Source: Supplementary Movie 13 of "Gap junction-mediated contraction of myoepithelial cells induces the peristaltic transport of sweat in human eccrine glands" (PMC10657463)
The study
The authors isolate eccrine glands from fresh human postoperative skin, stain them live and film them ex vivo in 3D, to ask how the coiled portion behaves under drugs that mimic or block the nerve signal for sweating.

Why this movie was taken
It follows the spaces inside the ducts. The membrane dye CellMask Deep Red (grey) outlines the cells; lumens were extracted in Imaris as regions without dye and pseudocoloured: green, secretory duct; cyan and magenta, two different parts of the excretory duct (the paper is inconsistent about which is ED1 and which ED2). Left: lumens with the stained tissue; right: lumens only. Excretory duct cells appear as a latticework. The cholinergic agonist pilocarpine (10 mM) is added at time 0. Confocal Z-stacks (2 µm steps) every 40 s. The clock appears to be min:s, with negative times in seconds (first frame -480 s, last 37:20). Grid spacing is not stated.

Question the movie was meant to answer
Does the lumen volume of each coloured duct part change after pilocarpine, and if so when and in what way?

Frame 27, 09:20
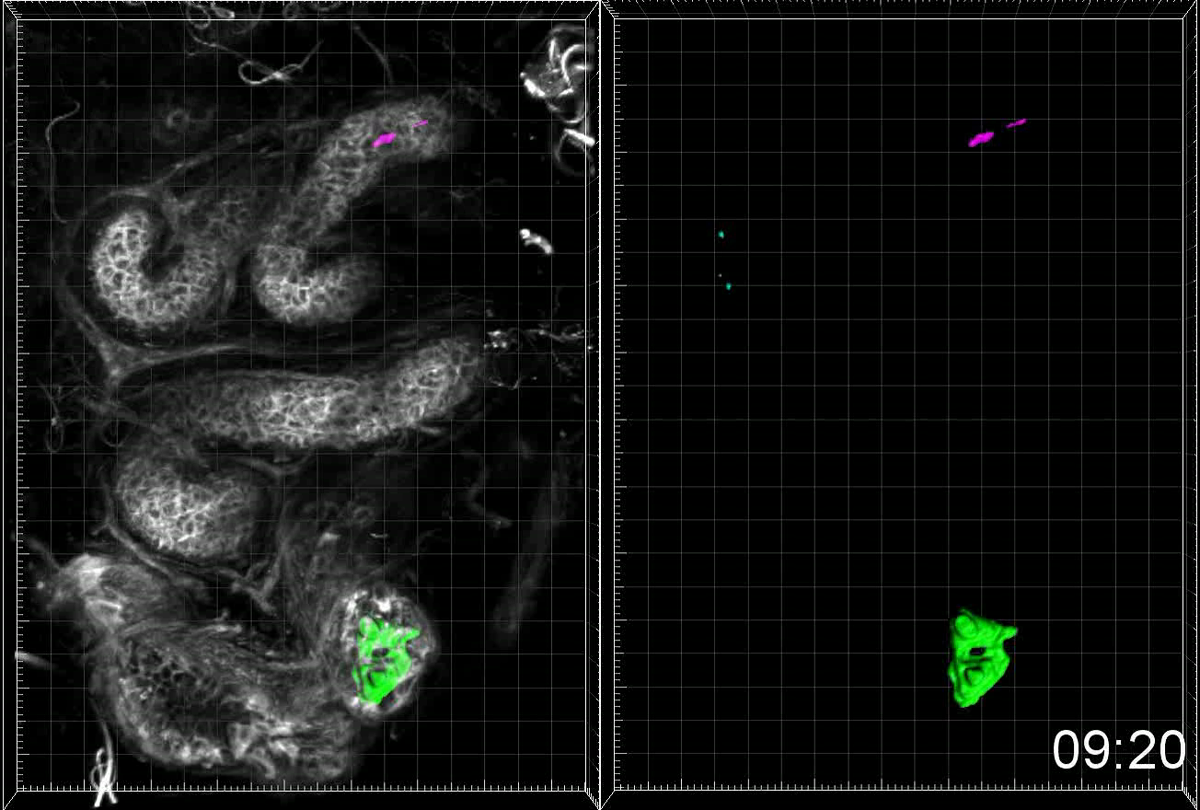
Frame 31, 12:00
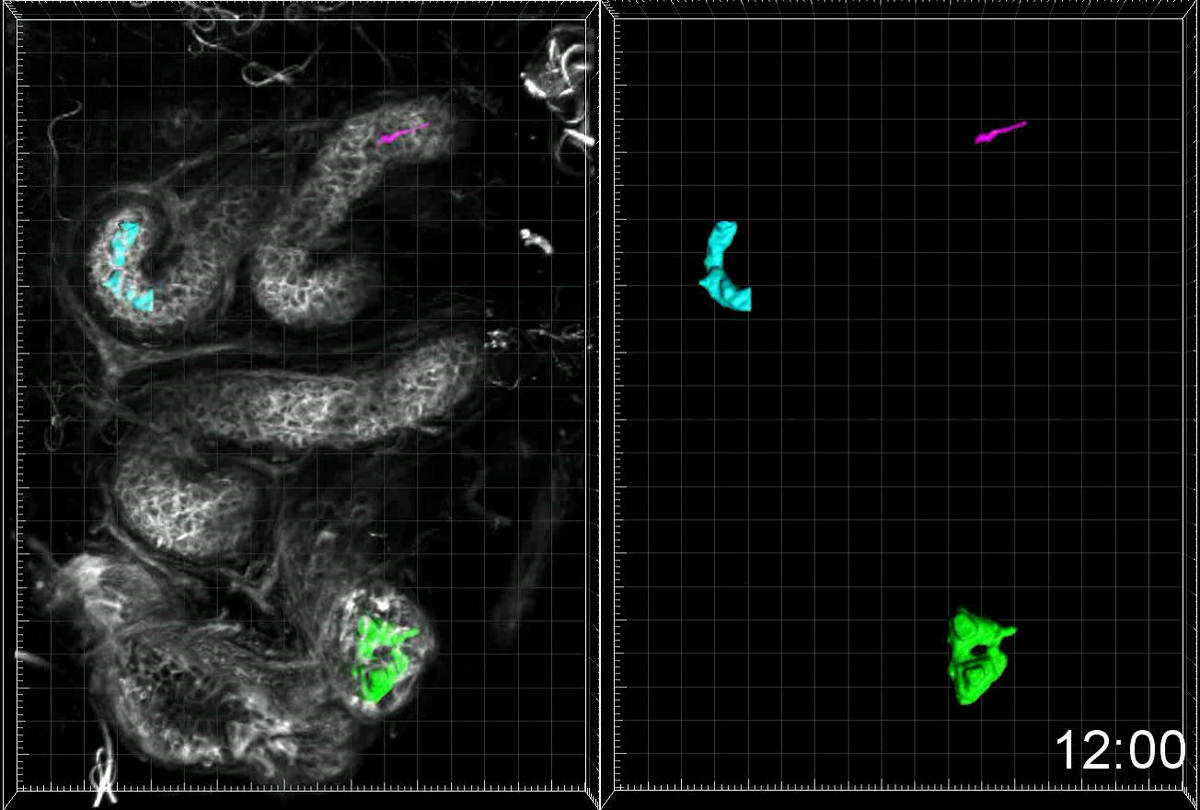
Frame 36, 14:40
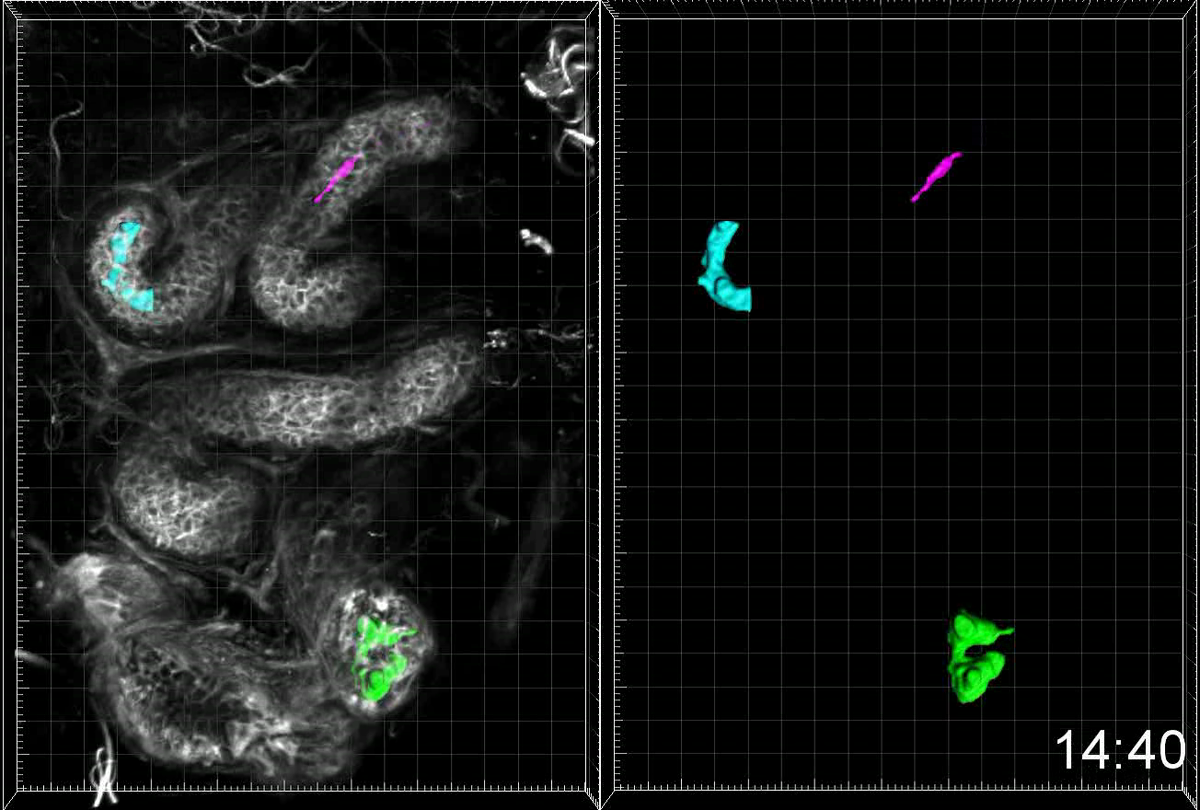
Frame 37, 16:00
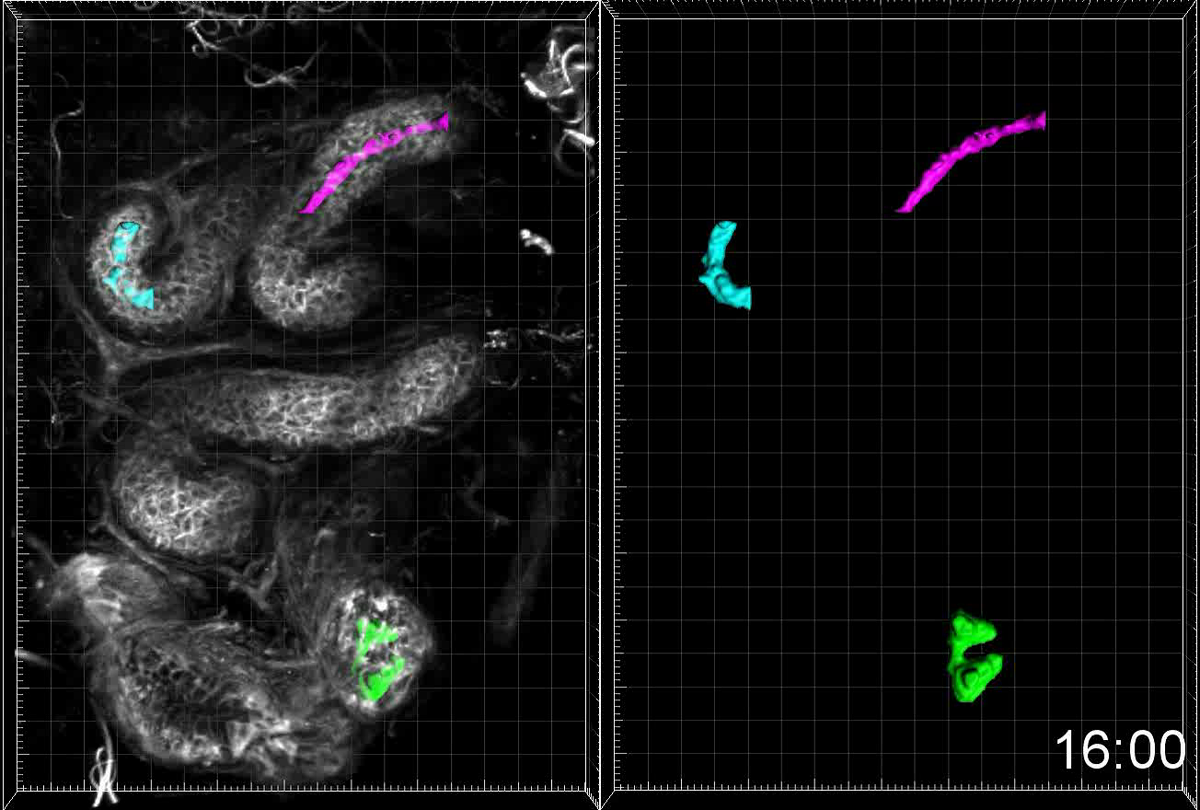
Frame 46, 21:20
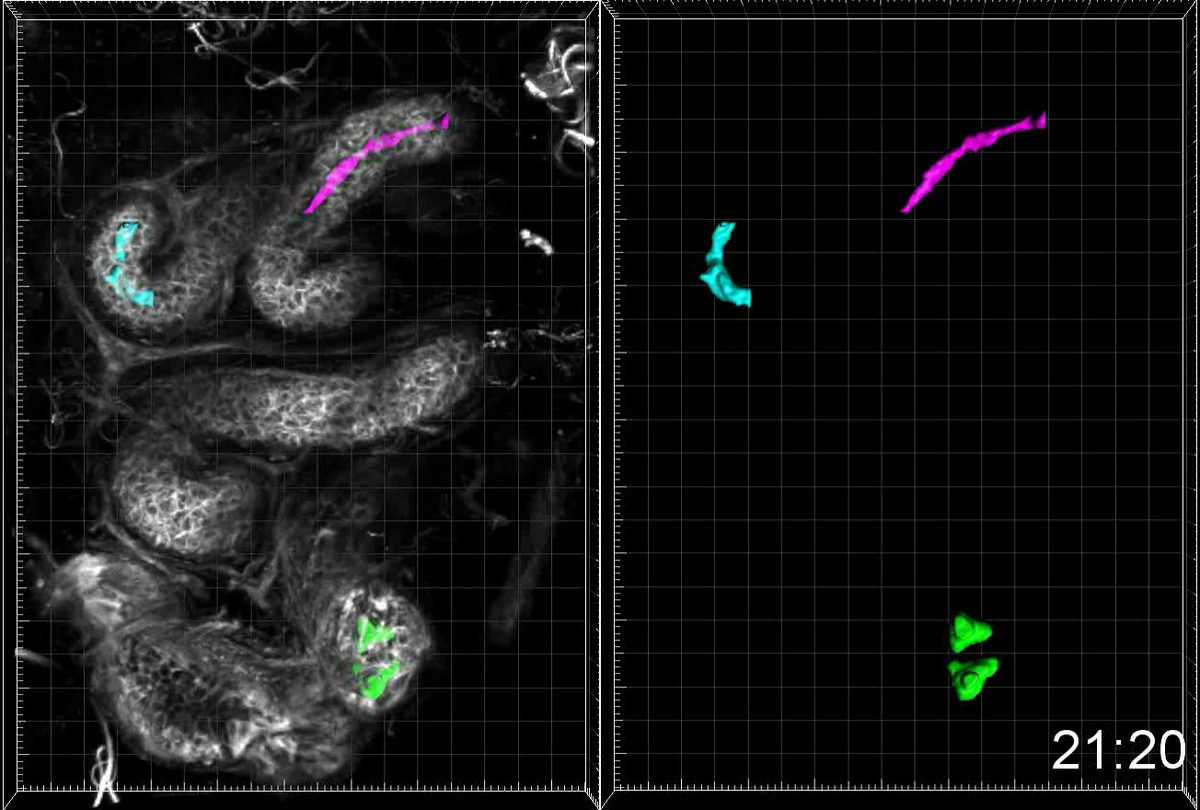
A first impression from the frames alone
A fixed throat seems to divide this duct into two compartments, seen both before opening and during re-closure. Seen: the early slivers (8:00 to 12:00) lie only on one side of a point along the duct. The sliver at 14:40 lies only on the other side and ends at almost that same point. After the full opening at 16:00, a waist forms there by about 24:00. The lumen splits there by 32:00 and nearly rejoins there at 37:20. The notes treat the early slivers and the late split as separate events, but their boundaries coincide in the lumen-only view. Inference: a structural narrow site (fold, bend, bulging cell or locally stiffer wall) may act as a passive gate that holds fluid on one side before letting it through. I know of no description of such a gate in the coiled sweat duct, but I have not searched for one. A weak spot in the segmentation could mimic it.

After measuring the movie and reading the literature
Sweat duct lumen breaks twice at one point
In one stretch of one human sweat duct, the traced inner space is interrupted at the same point before it fully opens and again as it shrinks, but whether the duct really pinches there or the tracing fails there is untested, and the paper's own figure speaks against it acting as a gate.

The question is whether one point along an excretory sweat duct acts as a throat, holding fluid on one side before opening and separating it again during shrinkage. The deciding test, raw stacks with a lumen-filling dye, cannot be run here, and everything below concerns one duct in one movie.

The repeated position is real in the traced surface. After opening, a local width minimum lies at 98-110 px along the duct in 17 of 17 distinct volumes, and the lumen is interrupted there in 5 of 17. Before opening, four of four slivers begin just to its right and the single later sliver ends just to its left; this survives motion correction.

Several parts of the first reading do not hold. The waist is present from full opening rather than forming at 24:00. It is the narrowest interior point in only 10 of 17 volumes. It is not unique: a second site near 180 px also breaks in 5 of 17 volumes.

The apparent switching of sides is unreliable. At 13:20 the magenta surface vanishes, and at 14:40 it is missing on the right, yet the dark space on the right remains as large as when it was painted. The movie shows about one distinct volume per 80 s. Fig. 7e at 12'00" shows both sides open with the gap between, whereas the movie's 12:00 frame shows one. This speaks against a gate that fills one side before the other.

What causes the break is open. A single calibre shrinking evenly is disfavoured: the stretch near 150 px starts narrower, keeps 70% of its width and stays joined, while the throat keeps 2%. Stain at the throat is bright before the drug and brightens further, and the extraction masks by intensity, so tracing loss is plausible. Yet an equally bright stretch at 150-170 px remains mostly painted. I infer some real local narrowing plus masking at a few fixed sites, without gating.

The other excretory lumen keeps a fixed minimum in 19 of 21 volumes but never breaks there. Three other movies hold no comparable lumen.

The source draws this gap in Fig. 7e without comment, plots total volume, and describes partition and recanalisation only for the secretory duct; its supplementary figures do not treat excretory lumens. A flow-opened valve-like segment is known in the vas deferens. What remains new is small: the coincidence of two breaks in one sweat duct.

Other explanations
1. Pure segmentation effect (bright or out-of-plane membrane, true calibre uniform): about 25%. For: bright on-axis stain that increases; wholesale surface loss at frame 33 with an unchanged grey void. Against: gradual thinning over about 16 min; equally bright s=150-170 mostly painted.

2. Structural site that passively gates fluid: about 7%. For: fixed in the tissue; disproportionate local loss; right void enlarges first, at frame 23. Against: both sides open together before the throat (Fig. 7e); right void persists at frame 35. Flow, pressure and upstream direction were not measured.

3. Uniform shrinkage of one calibre profile: about 5%. For: the waist is there from opening. Against: s=150 starts narrower and does not break.

4. Drift, depth step or chance: about 3%. Lateral shift is small; Z drift is untestable here.

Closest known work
Nearest opened: PMC10657463 (source, read in passages). Same lumen; Fig. 7e draws the gap, and the text describes a partitioned lumen that recanalises in the secretory duct. Left as new: only that in this one excretory lumen the break before opening and the break during shrinkage fall at the same place.
PMC13578819 (vas deferens, opened at passages): a collapsed, folded distal segment opened by flow, called a functional valve. Same general kind; different organ and wall, with direct flow evidence that is lacking here.
PMC5479532 (3D human sweat gland anatomy, opened with a keyword search): duct lumens narrower than secretory lumens; no local throat in the passage returned.
PMC10656516 and PMC8445475 (hydraulic microlumens; abstracts only): microlumens at cell contacts evolve to one cavity; general physics, not an adult duct.
PMC4357862 (OCT of sweat ducts; abstract only): duct diameter varies little relative to other structural parameters; different part of the duct.

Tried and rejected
My own first account, uniform shrinkage of one calibre profile, failed when tested: s=150 starts narrower than the throat and does not break. My earlier wording that the throat is the narrowest point in every open volume was also wrong: 10 of 17. Whole-patch phase correlation underestimated early motion and was replaced by local template matching. Brightness without motion correction exaggerated right-lobe darkening (1.19 to 0.82; corrected 1.02 to 0.83). Dark area in the left lobe does not rise before opening, so I claim no earlier hidden void there. Brightness as sole cause rejected because of s=150-170.

